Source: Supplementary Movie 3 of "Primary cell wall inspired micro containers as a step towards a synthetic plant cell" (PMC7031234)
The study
The authors build cell-free capsules that imitate plant cells. An outer shell of cellulose nanofibres and sugar beet pectin encloses lipids (oleic acid/oleate with a little of the phospholipids POPC and POPE). Capsules with a thin lipid layer around a large water core are called plantosomes; others in the same suspension start filled with lipid. The authors change the surrounding solution and watch the capsules respond.

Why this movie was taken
It looks at capsules after the pH was raised stepwise to about 8.6 in 0.2 M ammonium acetate and 0.1 M NaCl, in a flow chamber under a confocal microscope. Red is Rh-DOPE, a rhodamine-labelled phospholipid that marks the lipid; the shell is not labelled. There are no living cells. The file opens with a text card, followed by a single-panel red fluorescence view. No clock or scale bar is visible in the frames supplied; frame interval and scale are not stated, nor is it certain whether the frames step through time or depth.

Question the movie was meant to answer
Where is the labelled lipid in and around the capsules after this treatment, and what do the capsule surfaces look like?

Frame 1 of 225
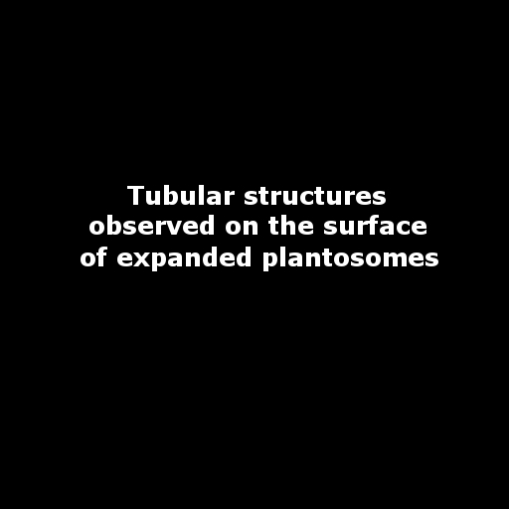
The system is a cell-free capsule that mimics a plant cell: a porous shell of cellulose nanofibres and sugar beet pectin stands in for the primary wall, and the oleic acid/oleate and phospholipid inside stand in for the plasma membrane. In a living plant cell, the wall resists a membrane pushed outward by turgor; here no metabolism or cytoskeleton acts, so any shape change must come from lipid chemistry, water movement and shell mechanics.

The experiment tests how the lipid responds to pH. Oleic acid in aggregates is known to be roughly half ionised around pH 8 to 9, where paired acid and soap favour bilayers over oil. Raising the pH to about 8.6 should therefore turn stored oil into hydrated, charged membrane, which takes up water and gains area. Surplus membrane confined by a shell could fold, or bud and extend as tubes, probably through weak points or pores.

No capsule is visible yet, so their state cannot be judged. The opening card gives only the authors' claim, that tubular structures lie on expanded plantosomes. Rh-DOPE will report where the lipid lies, but the unlabelled shell can only be inferred, and expansion cannot be verified without an earlier view of the same capsules.

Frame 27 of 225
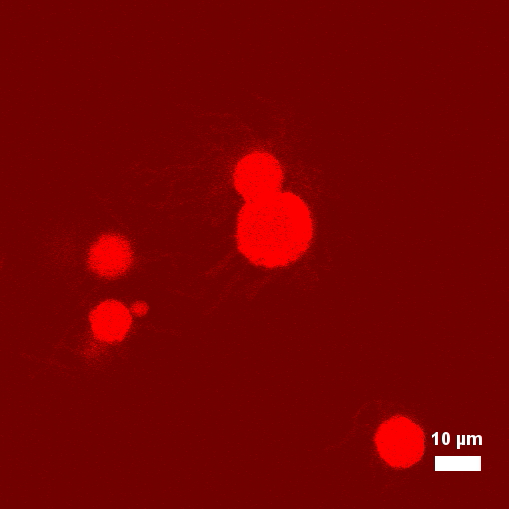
The capsules hold most of their labelled lipid in compact, rounded bodies, while a small share lies outside as fine threads on every capsule in view. Rh-DOPE fills bodies about 9 to 17 µm across: a joined pair, two neighbouring capsules, one of which bears a 4 µm satellite, and an isolated capsule. The signal is partly saturated, so a solid lipid core cannot be told from dense internal membrane.

The threads are probably hydrated oleate/phospholipid tubes that grew as raised pH turned oil into bilayer, much as myelin figures grow from swelling lipid. Dozens surround the joined pair, but they reach about 20 µm from its surface toward the neighbours and only 8 to 9 µm on the opposite side, and the isolated capsule's loop leans the same way. Gentle flow or an uneven shell could cause that lean, and labelled lipid coating loose cellulose or pectin fibres would look similar to tubes.

The joined pair and the satellite could be buds or partly fused neighbours. Neither their formation nor any expansion has been seen.

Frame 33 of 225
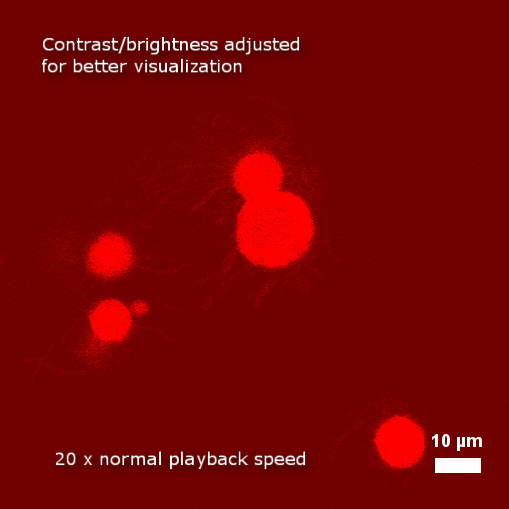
The capsules hold still while the lipid threads around them shift, so the threads behave as soft, flexible strands rather than stiff spikes fixed in the shell. Rh-DOPE threads beneath the joined pair and beside its smaller lobe lie along new paths, displaced by a micrometre or more. The strand that the plain neighbour sends toward the pair changes from a nearly straight path into a forked arc. The bodies, the junction of the pair and the small satellite keep their size and place, which, with the playback caption, favours a time series over a step in depth.

Thin bilayer tubes bend easily, so thermal motion or slow flow in the chamber could probably move them. Strands also pass in and out of the optical section, so a changed arc need not be new growth, and lipid-coated loose fibres remain possible.

Neither budding nor swelling is visible. The authors' contrast adjustment exaggerates the faint threads and probably adds to the bodies' saturation, so brightness does not show how lipid is shared between them.

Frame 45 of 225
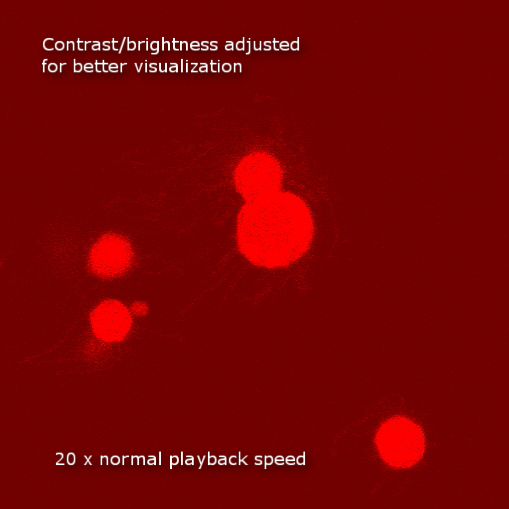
The threads keep bending and swinging while staying gathered around the same capsules, so most are probably tethered to the lipid or shell rather than drifting free. Rh-DOPE strands beneath the joined pair give way to a longer, straighter path of about 15 µm toward the satellite-bearing capsule. The loop that the isolated capsule has carried since the first view draws in from a long trailing strand to a hook close to its surface, and a second, fainter strand shows on its far side. A capsule therefore carries threads without a joined neighbour.

Bending over a few micrometres suits thin bilayer tubes driven by thermal motion, though lipid-coated nanofibres might do the same. The longer path need not be growth, since a strand swinging into the optical section would look alike.

The bodies, the junction of the pair and the satellite keep their size, so no swelling or budding shows. That does not rule out slow tube growth: if the bodies are lipid-filled and the tubes about 0.1 µm wide, even a hundred would draw less than 1% of the largest body's volume.

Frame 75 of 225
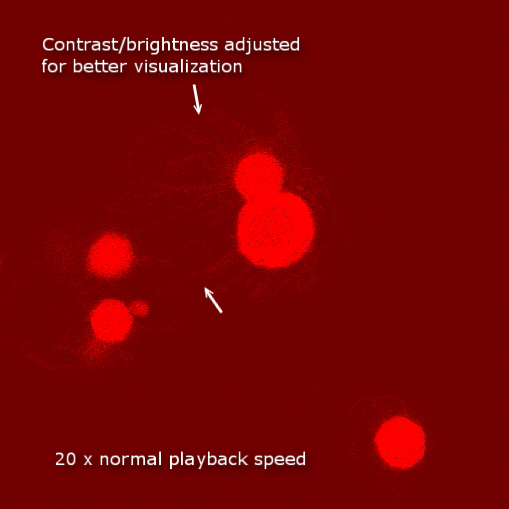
The threads keep rearranging around bodies that do not change, so the lipid outside the shells behaves as a flexible, tethered fringe with no sign of swelling or budding. A Rh-DOPE strand running outward from near the joined pair's junction becomes easier to follow, reaching more than one large-body diameter away. Curved strands lie beyond it, and the isolated capsule keeps a loop whose path has shifted.

Such loops and bends fit soft bilayer tubes moved by thermal motion, though lipid-coated fibres remain possible. The clearer strand probably swung into the optical section, because others faded meanwhile and no tip can be followed advancing.

The longest strands from the pair, the satellite-bearing capsule and the isolated capsule still lead toward the same side. Around the pair they reach about 21 µm from the surface there and under 8 µm opposite. Weak flow may align them even if it did not draw them out, but a shell that leaks lipid more on one side would also give this lean.

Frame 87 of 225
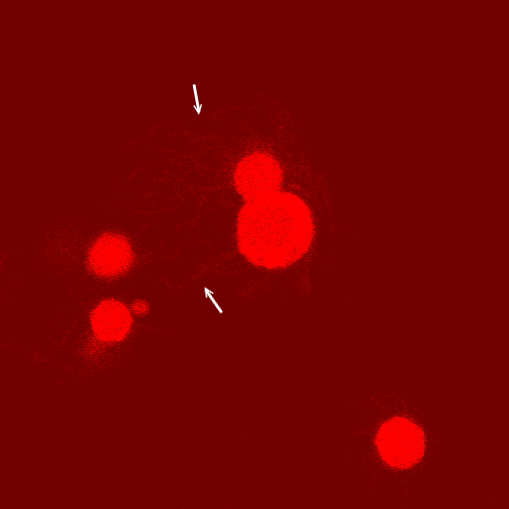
The lipid threads slacken and curl without the fringe spreading farther, which suggests flexible strands with spare length rather than filaments held taut. The fairly straight Rh-DOPE strands that ran outward from near the joined pair's junction give way to wavy paths and hooked loops. The plain neighbour also sends out a longer strand that hooks back before reaching the pair, so the two fringes now share the gap. The strand near the lower arrow stays roughly in line and keeps meeting the large body at the same place, so the threads do not all relax together.

Curling shows that flow does not hold the strands taut, yet the fringe still reaches much farther toward the neighbours than on the opposite side. A weak or fluctuating flow therefore remains possible. Thin, fluid bilayer tubes would probably bend this way in thermal motion, but lipid-coated nanofibres are not excluded, and strands still cross the optical section.

A small labelled spot appears in the notch beside the junction, where it could be a folded thread or a tiny vesicle; one view cannot show budding. The bodies and the satellite keep their outlines, so no swelling or measurable loss of lipid is evident.

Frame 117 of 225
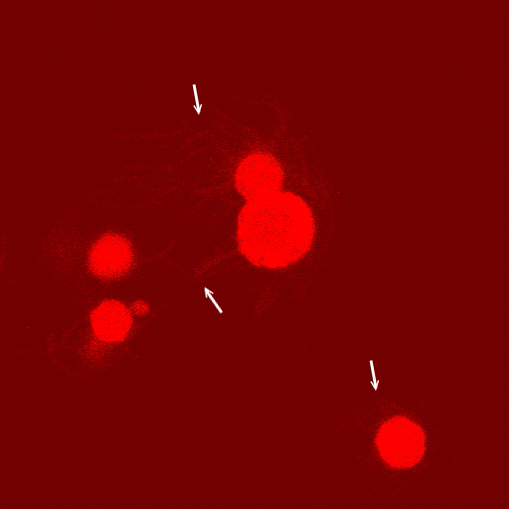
Threads from different capsules meet across the gap, so the fringe can briefly form one continuous path between lipid bodies. A Rh-DOPE strand from the plain neighbour curves toward the large body's rooted strand near the lower arrow, then meets its outer end. The two may only cross or touch, and no movement of lipid between them is shown.

The threads elsewhere straighten again on the side they had curled, so the slackening was a reversible change of shape rather than a step toward collapse. Longer, roughly parallel paths run from the joined pair toward the neighbours, while threads above the smaller lobe still hook the other way. Uneven flow plus thermal bending probably explains this mix.

The strand near the lower arrow keeps meeting the large body at the same place while its outer part shifts and often looks doubled. That is good evidence for a fixed root, perhaps where lipid leaves through a pore or weak point in the unlabelled shell, although a lipid-coated fibre anchored in the shell would behave alike. Its stem is over a micrometre wide, as a bundle or a many-layered tube might be.

The small spot beside the junction is gone, which favours a passing thread or loose vesicle over a growing bud. The capsules show no measurable swelling.

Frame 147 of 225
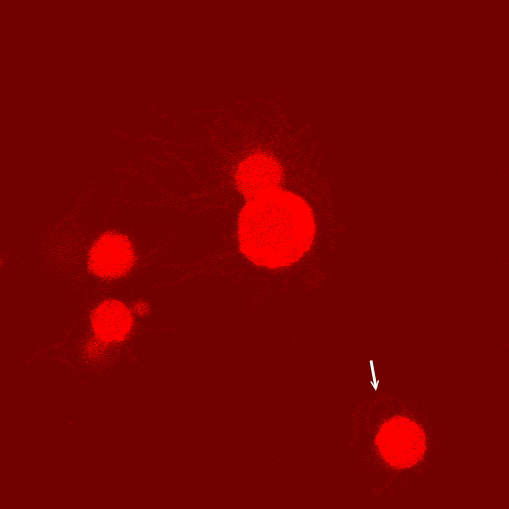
The lipid threads keep reshaping around fixed roots. The strand on the large body's side facing the neighbours swings into a longer, flatter, fainter path, but its inner end still meets the surface at the same place. The isolated capsule's Rh-DOPE strands likewise curve out from one side while a strand on the far side brightens, and both sides have carried threads in earlier views. Lipid probably emerges, or fibres are anchored, at a few lasting sites in each shell.

An arc now leads from the hazy patch of lipid beyond the plain neighbour toward the joined pair's fringe. The patch is probably another capsule out of focus, bearing threads of its own. Early in the interval the plain neighbour's strand also reaches the end of the large body's rooted strand again, so contacts between fringes recur.

Around the joined pair, threads above the smaller lobe fan outward and then curl again, which supports flexible tethers under thermal bending and uneven flow.

The large body keeps its size, while the satellite and the smaller lobe dim slightly and the plain neighbour sharpens and widens. Opposite changes in different bodies fit a slow focus shift better than lipid loss, and no budding, fusion or swelling is shown.

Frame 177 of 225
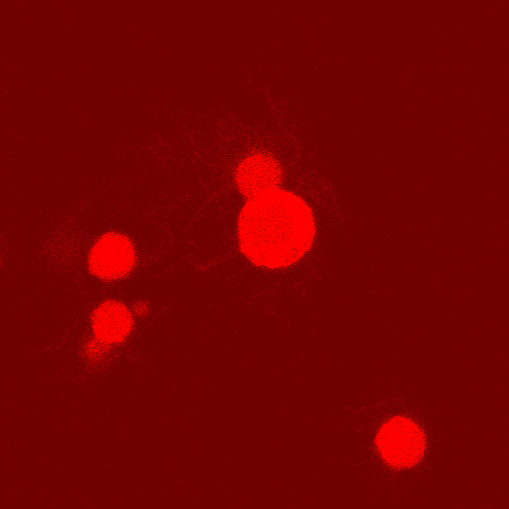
The threads swing round from long paths toward the neighbours into a looser fringe that points several ways, so the tethers sample many shapes while their roots stay in place. The Rh-DOPE strand on the large body's side facing the neighbours first lies flat, briefly curls into a hook, then forms a brighter stretch, and it meets the surface at the same place throughout. Other strands point outward from the smaller lobe, down its far side and beneath the large body, so lipid probably leaves the shell at many sites.

The isolated capsule's strands on one side flatten closer to its surface. The strand on its far side brightens, then its outer part fades while label remains near its base. A strand tilting out of the optical section would look like this, and so would partial retraction.

Such slack, reversible bending suits tubes under low tension, though lipid-coated fibres remain possible. The large body keeps its size, but the smaller lobe and satellite go on dimming and the plain neighbour goes on sharpening. A lasting focus shift explains these opposite changes most simply, so they are not evidence of budding, fusion or swelling.

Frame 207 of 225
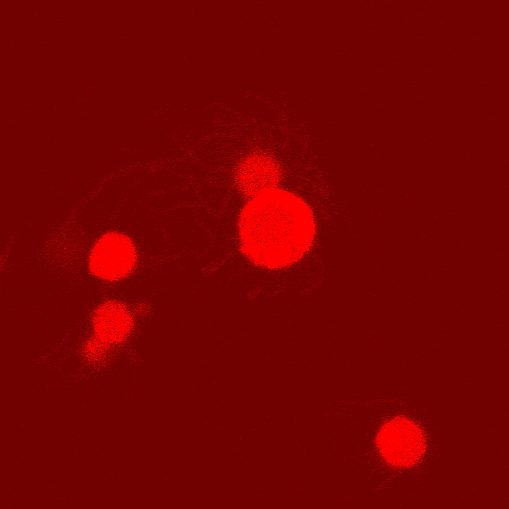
Threads from separate capsules overlap to span the gap. A strand rooted at the hazy lipid patch beyond the plain neighbour grows clearer and arcs over that neighbour, and its outer part merges with strands from above the smaller lobe. Together the Rh-DOPE path is about two large-body diameters long, with no single tip to follow. The far part strengthened first beside the patch, while the patch itself brightened, so this is probably a capsule and its tube coming into focus and not growth across the gap. Earlier in the interval the plain neighbour also sends its own strand up into the pair's fringe. A continuous lipid bridge is not shown.

The strand on the large body's side facing the neighbours swings into a short, steep, thick stretch while its inner end stays in the same place, as expected of a rooted tether. The strand on the isolated capsule's far side returns, so its fading was probably a move out of focus.

The smaller lobe and satellite grow dimmer and blurrier, and the lobe's visible section shrinks, while the plain neighbour's section widens. That fits a continuing focus shift better than lipid loss or swelling, and no budding appears.

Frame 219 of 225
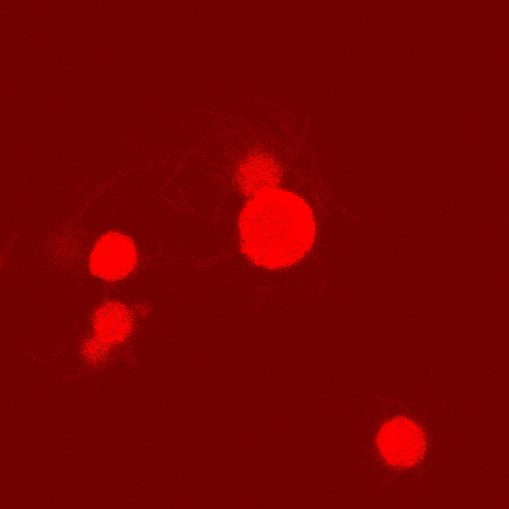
The lipid fringe keeps changing shape, and the apparent span between capsules now looks more like overlapping strands than a lasting bridge. The Rh-DOPE arc stays clear where it leaves the hazy lipid patch but becomes patchy toward the joined pair, whose own strands now cross it at an angle. The clear stretch therefore probably belongs to the capsule behind the patch, although one tube leaving the optical section partway would look the same.

The thick strand on the large body's side facing the neighbours swings flatter while its inner end stays put, again behaving like a rooted tether. The isolated capsule's main strand tilts and leads down to its surface, which supports attachment there too.

Most visible label thus remains in the rounded bodies, with a sparse, mobile fringe outside. Lipid tubes at low tension remain the likely explanation, but lipid-coated fibres cannot be excluded.

The large body's steady size shows no swelling there. The smaller lobe, now much dimmer, ends at the large body's intact edge, so the two look like separate bodies in contact, with the focus leaving the smaller one. Any pH-driven expansion or tube growth probably preceded this recording.

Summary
The system is a cell-free capsule: a cellulose and pectin shell acts as the wall, and fatty acid with phospholipid acts as the membrane. At about pH 8.6, partly ionised oleic acid is known to favour hydrated bilayers over oil (vesicle window of pH 8.2 to 10.1 for oleic acid alone, PMC12786916), so surplus membrane could probably escape the shell as tubes. The opening card (frame 1) states that tubes are present.

From frame 27, Rh-DOPE fills rounded bodies 9 to 17 µm across, and faint threads surround every capsule. Around the joined pair they reach about 18 to 24 µm toward the neighbouring capsules but only 8 to 10 µm on the opposite side, a lean that lasts throughout. The threads bend (33–75), curl (87), straighten (117) and spread several ways (177). Threads from neighbouring capsules meet or overlap in the gap (105–123, 189–219) without a lasting bridge. These reversible changes suggest slack tethers moved by thermal bending, with weak flow or uneven shell exit sites giving the lean. Individual threads show no clear growth.

The large body stays within about 2% of 17 µm. From about frame 100 the smaller lobe and the satellite dim and blur, the satellite-bearing capsule later softens too, and its plain neighbour sharpens and widens from 9.2 to 10.5 µm. These opposite changes suggest a focus shift. Each view is held for about six file frames, giving 33 distinct views. Playback is 20×, but no view interval is stated, so only frame numbers are usable.

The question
The movie answers it partly. Most visible label lies in the rounded bodies, with a small share in threads outside them (frames 27–219). All the focused capsules carry threads, and the surface is best described as a mobile fringe. The thick thread on the large body's side facing the neighbours meets the surface at the same place in every view sampled (27–219), and the isolated capsule also keeps threads at lasting sites on two sides, so attachment is likely.

The movie does not show that the threads are hollow, how they cross the unlabelled shell, or that the capsules expanded. The lack of a thin lipid ring does not argue against expanded plantosomes: in the same paper's Movie 2 a plantosome fills with label at about pH 8.3, then widens by about a quarter at 8.6. Capsules that began lipid-filled would look alike here, so the two cannot be told apart. Saturation prevents comparison of lipid amounts.

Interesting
1. The joined pair starts with a broad junction, about 8 µm wide, beside a lobe 11 µm across (27–135). As the lobe dims, the large body's edge appears complete behind it (177, 219). Bare oil drops sharing lipid usually round up, so these are probably separate bodies pressed together or overlapping, perhaps kept apart by shell material. I am moderately sure they are separate, but unsure of the cause. Shell staining and photobleaching one lobe would test for a barrier or shared lipid.

2. The large body's centre is slightly dimmer than the more saturated zone around it (27, 87, 147, 219). Membrane-rich lipid might form first at the outside, where alkaline solution enters, but dye distribution or optics could do the same. An expanded plantosome in Movie 2 also ends with a dimmer centre. My confidence in a cause is low. Unsaturated depth stacks with a polarity-sensitive dye, before and after the pH rise, would help.

3. The hazy patch beside the satellite-bearing capsule becomes a clearer lobe while that capsule and its satellite fade (87, 177, 219). Lipid might be moving into an outgrowth, but a focus shift is more likely, because other bodies change in opposite directions. Repeated depth stacks measuring total label in each body would separate these.

